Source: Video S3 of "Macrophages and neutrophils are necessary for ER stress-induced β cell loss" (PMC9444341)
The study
The authors use zebrafish larvae with insulin-resistant muscle (zMIR, dominant-negative Igf1r in skeletal muscle), overfed in egg yolk for 8 h a day on three days from 6 days post fertilization, to study how innate immune cells and pancreatic β cells interact.

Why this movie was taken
Live confocal imaging of the principal islet in immobilized larvae, about 66-68 h after overfeeding began. β cell nuclei are red (H2B-mCherry) and form the cluster. In the opening clip neutrophils are green; in the closing clip neutrophils are also red (labelled "moving") and macrophages are green. The text also describes a clip with green (GFP) endothelium; its exact place in the file is unsure. Volumes about 35 µm thick were taken every 15 or 30 s. Scale bar 30 µm in the first frame, 50 µm in the last. The printed clock probably restarts with each clip.

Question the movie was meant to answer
How do neutrophils and macrophages move relative to the islet and to each other, and does anything change in the β cells?

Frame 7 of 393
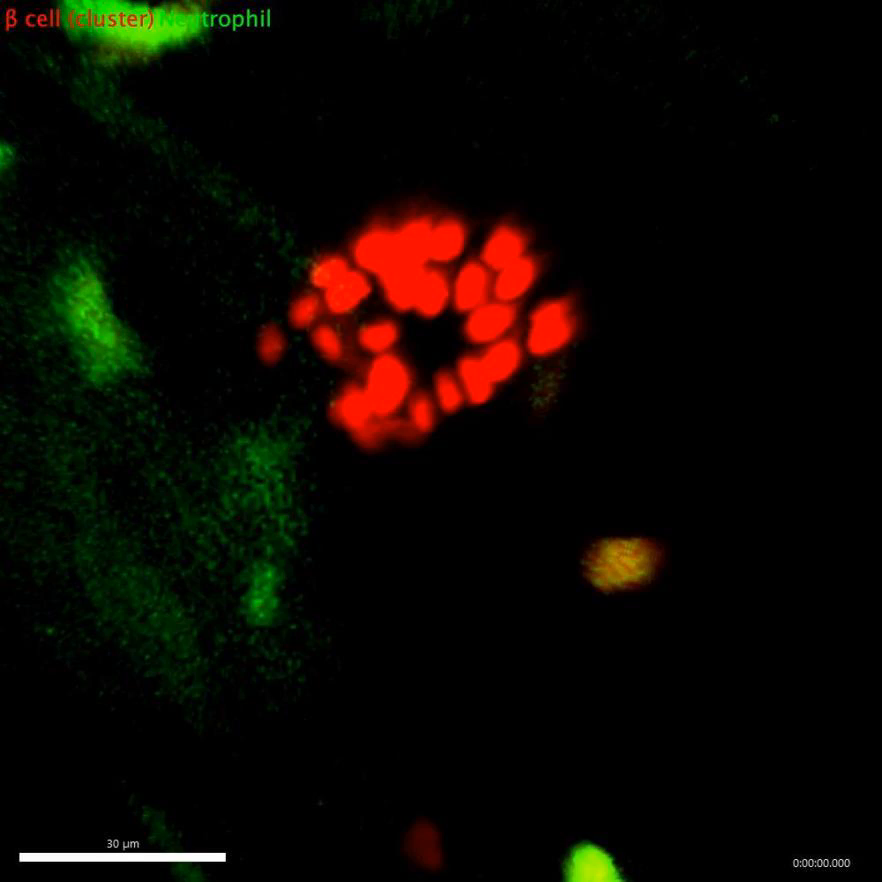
The principal islet of a zebrafish larva is the fish's main early source of insulin: its β cells sense nutrients and secrete insulin into nearby capillaries. In zMIR larvae, skeletal muscle responds poorly to insulin, so overfeeding should raise demand on these cells. In other work, neutrophils patrol tissues by amoeboid crawling and gather where damage or chemokine signals attract them, while macrophages survey, engulf debris and can shape β cell growth or survival. The experiment asks whether such cells visit the islet about three days into overfeeding, and whether the β cells change.

At time zero the islet looks compact and intact. Some 25 H2B-mCherry nuclei, smooth and mostly oval, are packed into a cluster about 45 µm across, with no obvious fragmented nuclei, although bright or overlapping ones hide chromatin detail. The unlabelled centre probably holds β cell cytoplasm, other endocrine cells or a vessel, since the marker shows nuclei only.

No clear neutrophil lies within the islet. Candidates sit in surrounding tissue, including an elongated cell roughly 25 µm away. Some bodies, such as the one below the islet, emit in both channels and may be autofluorescent pigment or gut material; movement will help identify the true neutrophils.

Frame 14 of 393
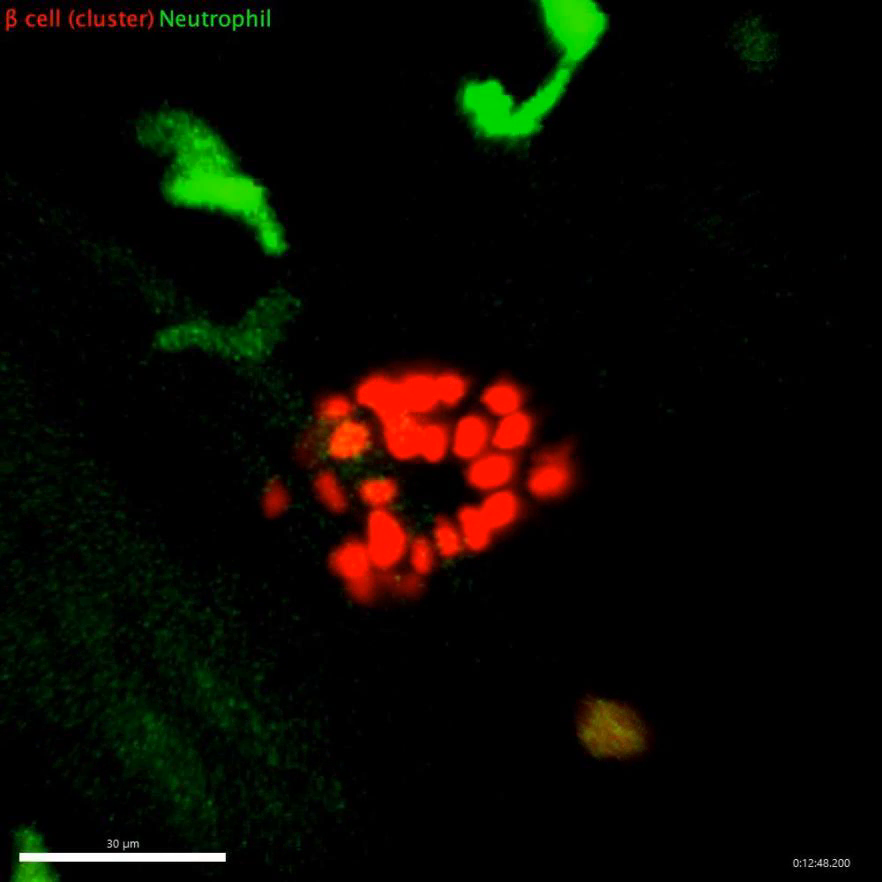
Neutrophils are patrolling the tissue around the islet and touching its edge only briefly, while one β cell nucleus on the edge they visit fades. Elongated cells come within about 2 µm of the border at 3:40, overlap it at 5:29 and lie about 4 µm away at 7:20; neutrophil signal overlaps β cell nuclei near 11:00 and has mostly gone by 12:48, apart from a weak overlap on one nucleus. Because the view appears to combine depths, overlap could mean a cell lying above or below, not infiltration.

The cells change shape and place within the two minutes between frames, as in amoeboid crawling, so individuals cannot be followed reliably.

The fading nucleus drops to about half its brightness by 5:29 and a fifth by 12:48, spreading without distinct fragments, while a neighbour about 5 µm away keeps three quarters. It is a candidate for the β cell loss that the clip's title claims. Dimming is already clear at 3:40, before the first overlap, so contact killing is not shown. The islet also shifts about 20 µm together with the dual-emitting body, so that body is not a crawling neutrophil, and a tilt carrying the nucleus out of the imaged depth remains possible.

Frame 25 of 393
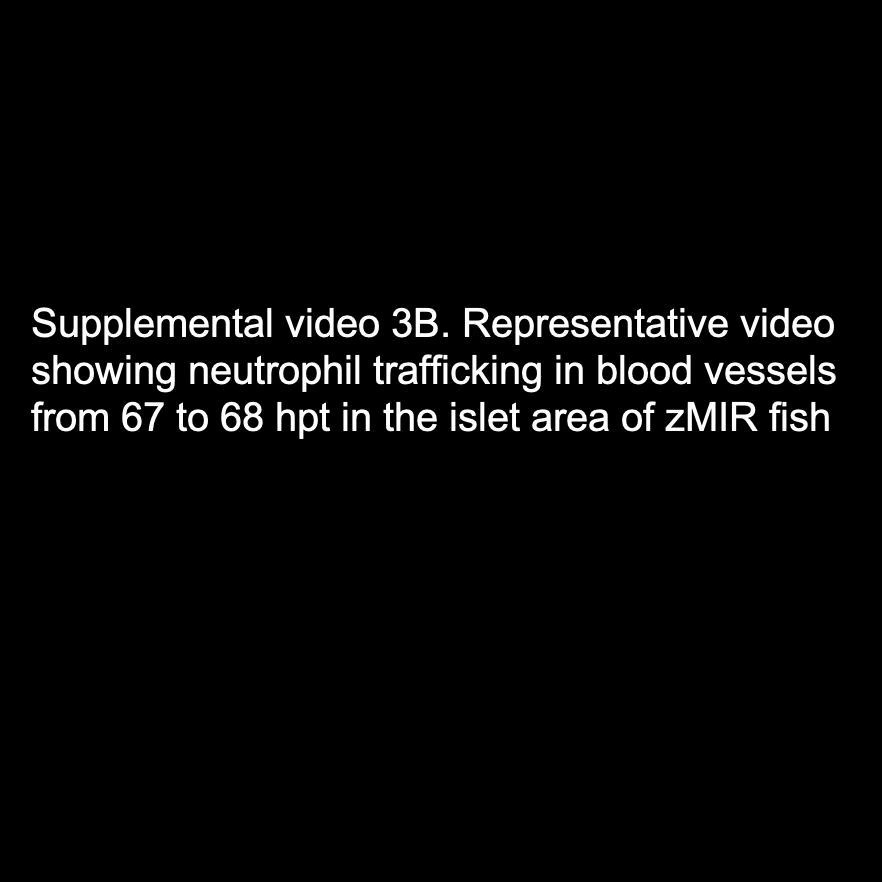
Neutrophils keep scanning the tissue around the islet and touch it twice more without settling. A compact cell lies about 8 µm from the nearest β cell nucleus at 14:37 and about 10 µm away with short protrusions at 16:27, then is gone. At 23:46 a neutrophil presses against the edge and covers the place where the fading nucleus lay, and is gone by 25:36; at 31:05 another lies along a different part of the border. At 29:15 a three-armed cell is about 13 µm away; such arms fit a crawling neutrophil testing several directions with actin-driven protrusions, though two touching cells could look similar.

The fading edge nucleus reaches background by 23:46 and does not return, and the nucleus beside it dims too, while a close neighbour keeps its shape and most of its brightness. Selective, lasting disappearance favours real loss of a β cell, but the whole islet also loses about 15% of its signal, so departure from the imaged depth is not excluded. The neutrophil at 23:46 arrives when the nucleus is already nearly gone, so it could be clearing remains or simply passing.

Clip B, covering 67–68 hpt (probably hours post-treatment), now begins. Its title says that neutrophils traffic in blood vessels, a route clip A could not establish because vessels were unlabelled.

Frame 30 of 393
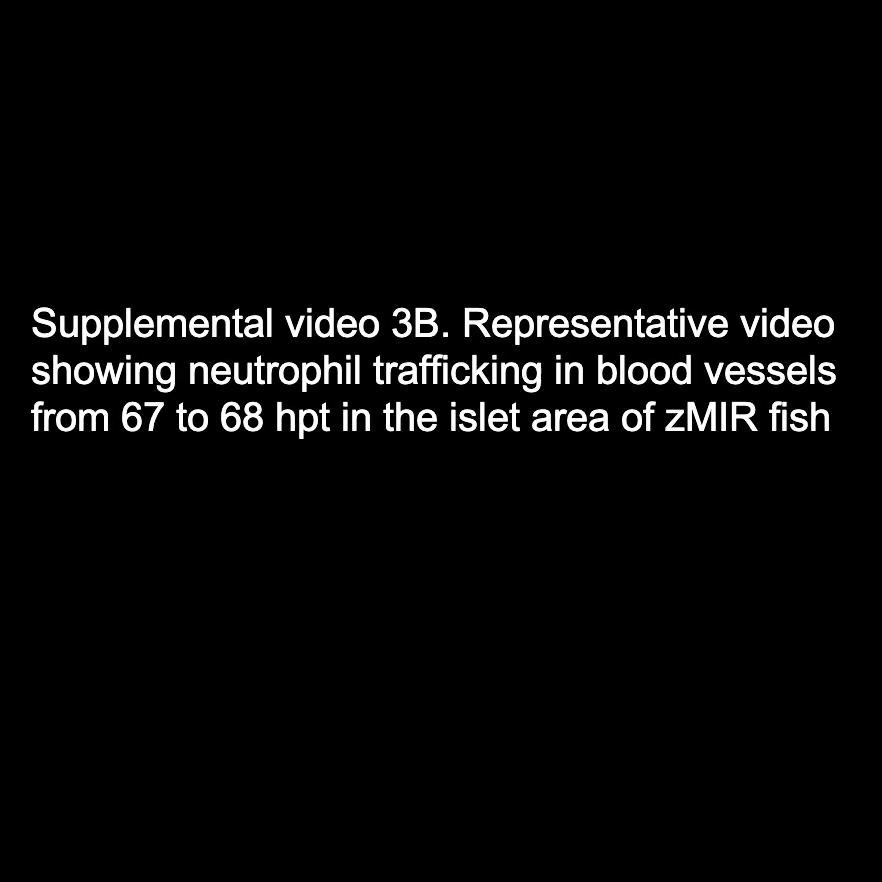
No cells are visible in this interval: the clip B title stays on screen, so neither the neutrophils nor the β cells can be said to have changed, and no biological time can be read from it.

The title's claim, that neutrophils traffic within vessels near the islet, still needs testing. In other work, neutrophils carried freely by blood cross a field in a second or less, too fast for volumes taken every 15 or 30 s. Neutrophils that can be followed from volume to volume would therefore more likely be adhering to and crawling along the endothelium, held by integrins, or moving through tissue outside it. If the endothelium is labelled in this clip, cells that stay within its walls and follow its branches would support a vascular route, whereas cells crossing the walls would suggest exit into tissue around the islet.

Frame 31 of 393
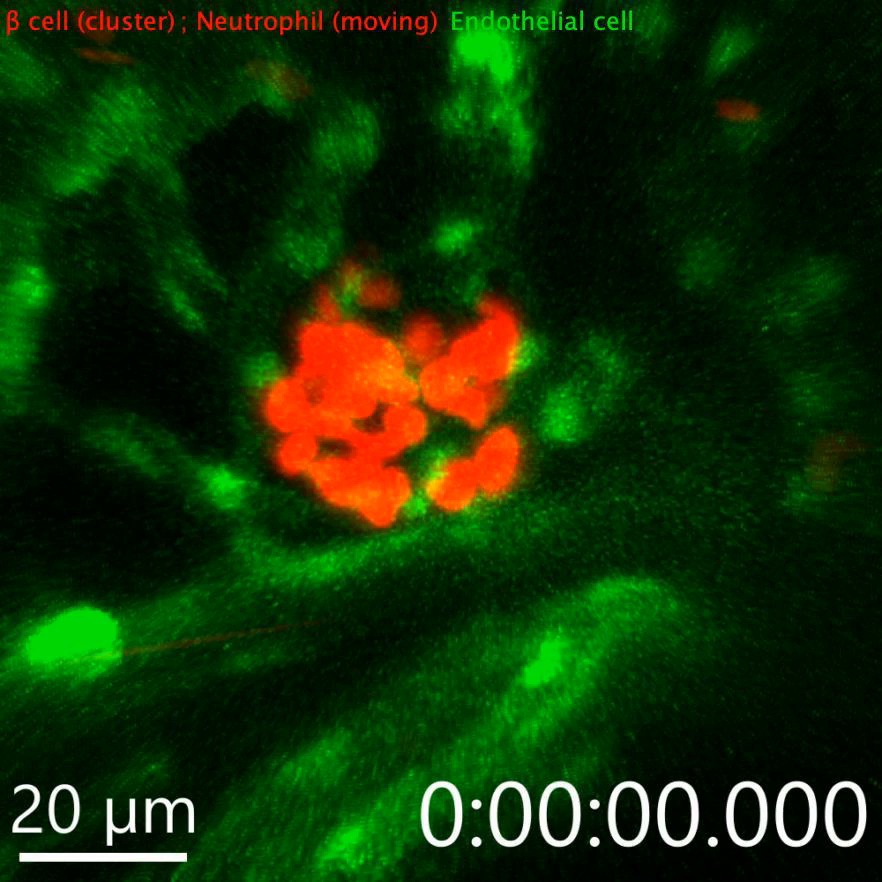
With the endothelium now labelled, the islet can be seen in close contact with its blood supply, the arrangement that lets β cells sense glucose and release insulin into blood. Endothelial signal borders the cluster, about 30 µm across here, and enters a cleft between groups of β cell nuclei. This supports the earlier suggestion that a vessel could occupy unlabelled space in the islet, although combined depths could also produce the overlap. Broader bands beside the islet probably belong to larger vessels.

Neutrophils share the β cells' channel, so only those outside the cluster can be recognised, and one inside could be missed. A few small, faint bodies in the surroundings are candidates. A thin streak, about 23 µm long, runs along an endothelial band beside the islet; it may be a fast-flowing cell smeared during scanning, so blood-borne cells might leave brief traces even if they cannot be followed. The β cell nuclei look intact at this new time zero; movement cannot yet be judged.

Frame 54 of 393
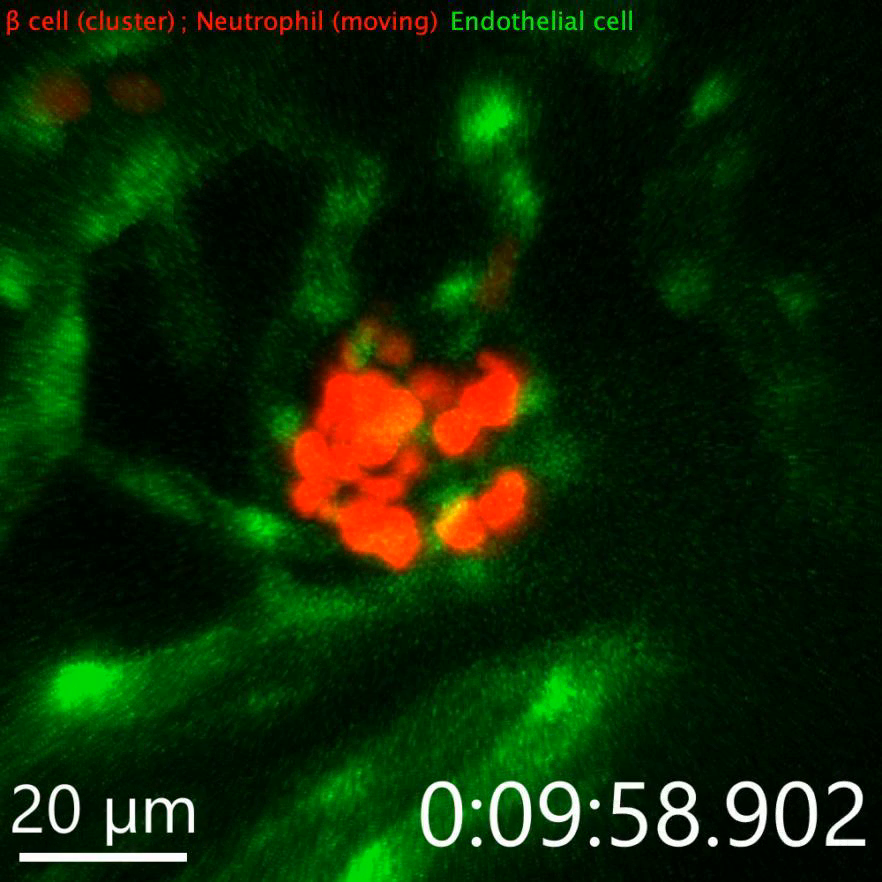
Neutrophils pass the islet along the vessels that reach it, most for only one volume, until one returns repeatedly to the same small vessel. Single-volume visitors lie along a vessel on one side of the islet (0:26, 1:18, 3:02, 4:21) and at the end of another (3:28, 4:47). Thin streaks run along the same vascular band at time zero, 1:18 and 6:30, and one reaches the outer side of the cleft at 1:18, which strengthens the idea that fast, blood-borne cells use these routes.

From 8:41 neutrophil signal occupies the small vessel leading to the islet in every volume: a short body beside the islet, a longer one farther along at 9:07, one about 19 µm away at 9:33, and an elongated body about 6 µm from the nearest β cell nuclei at 9:58. This fits a cell crawling to and fro along the endothelium, or several cells in succession.

One β cell nucleus on the outer side of the cleft dims by more than half by 9:08 without breaking up. The endothelial patch beside it starts to fade after about 5:13, so a local depth change probably contributes.

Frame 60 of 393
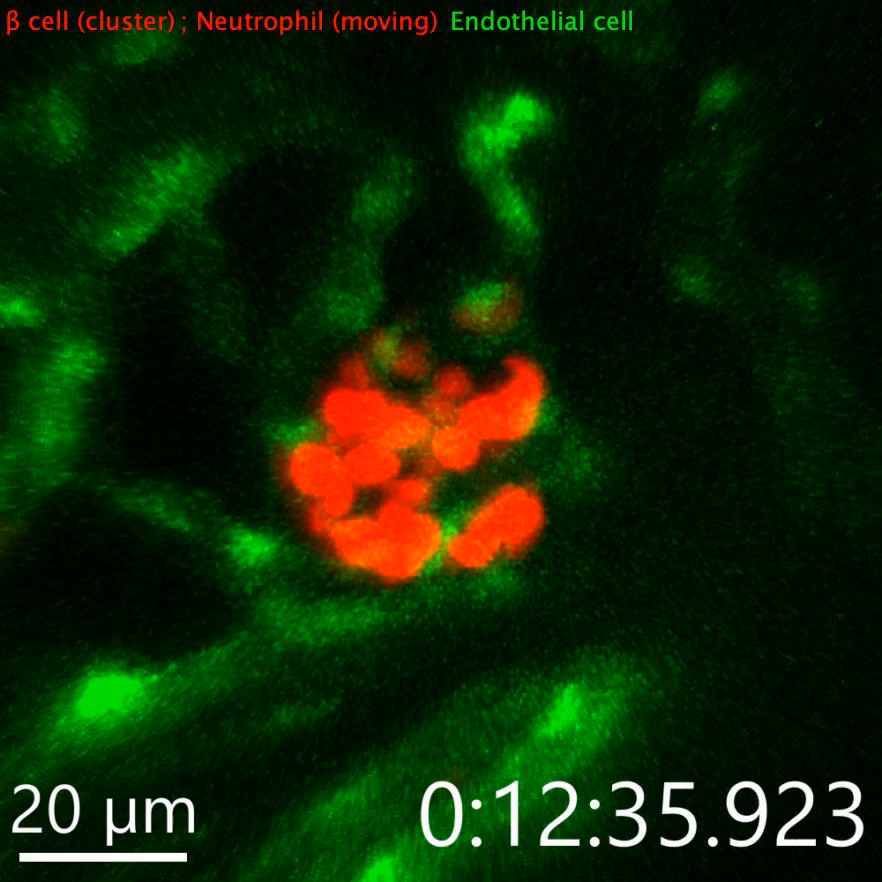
At least one neutrophil lingers in the small vessel leading to the islet, moving back and forth along it. It is compact near the islet at 10:25, stretches back along the vessel to about 14 µm by 10:51, shows two bulges at 11:43, and is again short and close to the islet at 12:35, about 4 µm from the nearest β cell nuclei.

The cell follows the vessel's curve and occupies the gap between two endothelial segments, so it is probably inside the lumen, stretched by the narrow bore and held by adhesion against flow; crawling just outside remains possible. The two bulges could also be two cells passing in sequence.

Two rounder neutrophils farther away disappear within 26 s, fitting quicker passage or a move out of the imaged depth. The β cell nuclei show no division or fragmentation; their altered overlaps at 12:35 accompany a tissue shift.

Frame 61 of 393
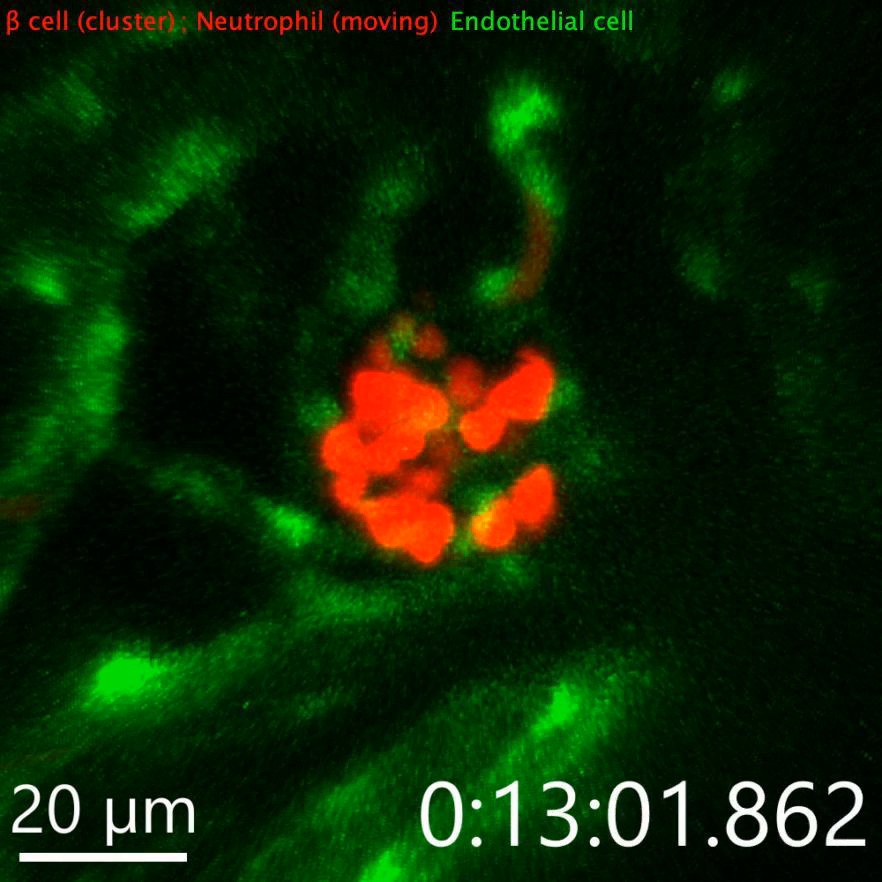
The neutrophil in the small vessel leading to the islet extends back along the vessel again, another back-and-forth change rather than a settled stop. Within 26 s the short body, about 8 µm long beside the islet, is replaced by a thin curved one about 13 µm long and 3–4 µm wide. It bridges the gap between the two endothelial segments, and its near end is now about 6 µm from the closest β cell nucleus, up from about 4 µm.

Its smooth bend in line with the vessel strengthens the case for a cell inside a narrow lumen, molded by the bore. Integrin adhesion and actomyosin contraction could drive such crawling, but pulsing blood flow might also push a loosely held cell. Replacement by a second neutrophil cannot be excluded.

The islet and nearby vessels shift together, the islet unevenly, so the wider gaps between β cell nuclei probably reflect tissue movement or a depth change. No division or fragmentation is evident.

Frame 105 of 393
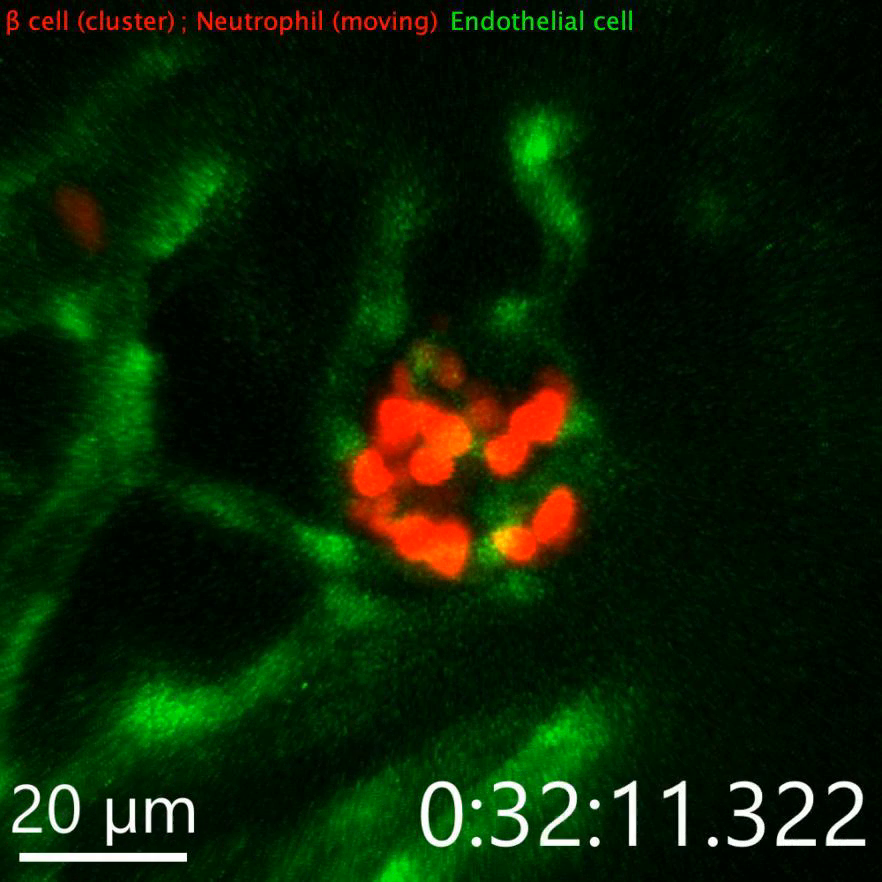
A neutrophil, or several in turn, keeps working to and fro in the small vessel leading to the islet for many minutes and then withdraws, so the contact is prolonged but temporary. The signal repeatedly shortens against the islet and stretches back along the vessel; at 14:21, 20:26 and 27:50 it broadens to reach dim bodies at the islet's edge. It weakens overall but stays visible to 27:50, lies farther up the vessel at 28:16–28:42 and is gone by 29:07. The vessel was thus occupied in every volume from 8:41, about 20 minutes. Withdrawal away from the islet fits reverse crawling or flow once adhesion loosens. At 31:19 a new body stands at the same site and is gone at the next volume.

The vessel on the islet's other side also carries neutrophils: a long thin one curves along the islet border at 22:11, others appear at 23:29–25:13 and 29:07, and one overlaps the border nuclei at 30:00. Together they favour surveillance from islet vessels, though exit through the walls cannot be excluded.

β cell nuclei beside the cleft dim, and one at the outer edge gives way to smaller faint bodies by 20–22 min. Endothelium beside the cleft nuclei also fades to about half by 14 min, so depth drift competes with β cell loss.

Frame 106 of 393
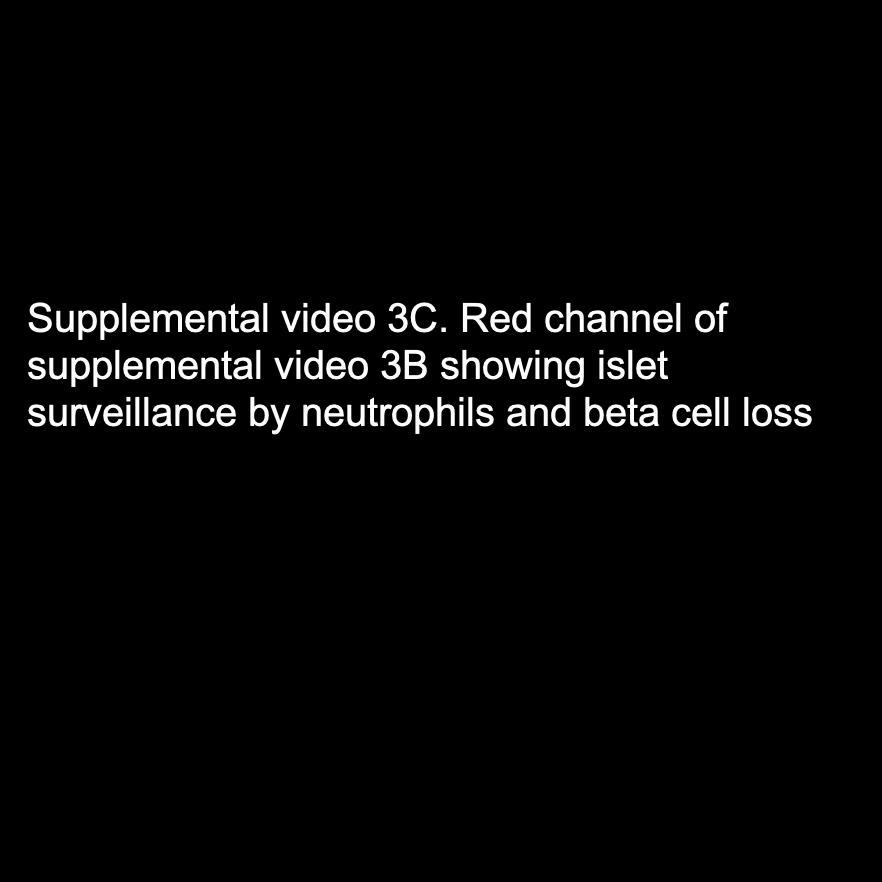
No cells are visible here, because clip C opens with a title card and neither neutrophils nor β cells can be said to have changed. The title says that clip C replays clip B's neutrophil and β cell channel, so it is a second look at the same islet, not independent evidence.

It also claims β cell loss, which makes my depth-drift explanation for the spreading nuclei less secure, since sparse samples could have missed one cell disappearing. H2B-mCherry is a stable chromatin protein, so a β cell that merely switched off its promoter should keep a labelled nucleus for hours. Abrupt loss of one nucleus would therefore suggest death, engulfment or departure from the imaged volume. Shrinkage or fragmentation while neighbours stay steady would favour death, whereas several nuclei fading and returning together would favour drift. Even a convincing loss near a neutrophil would not show that the neutrophil caused it.

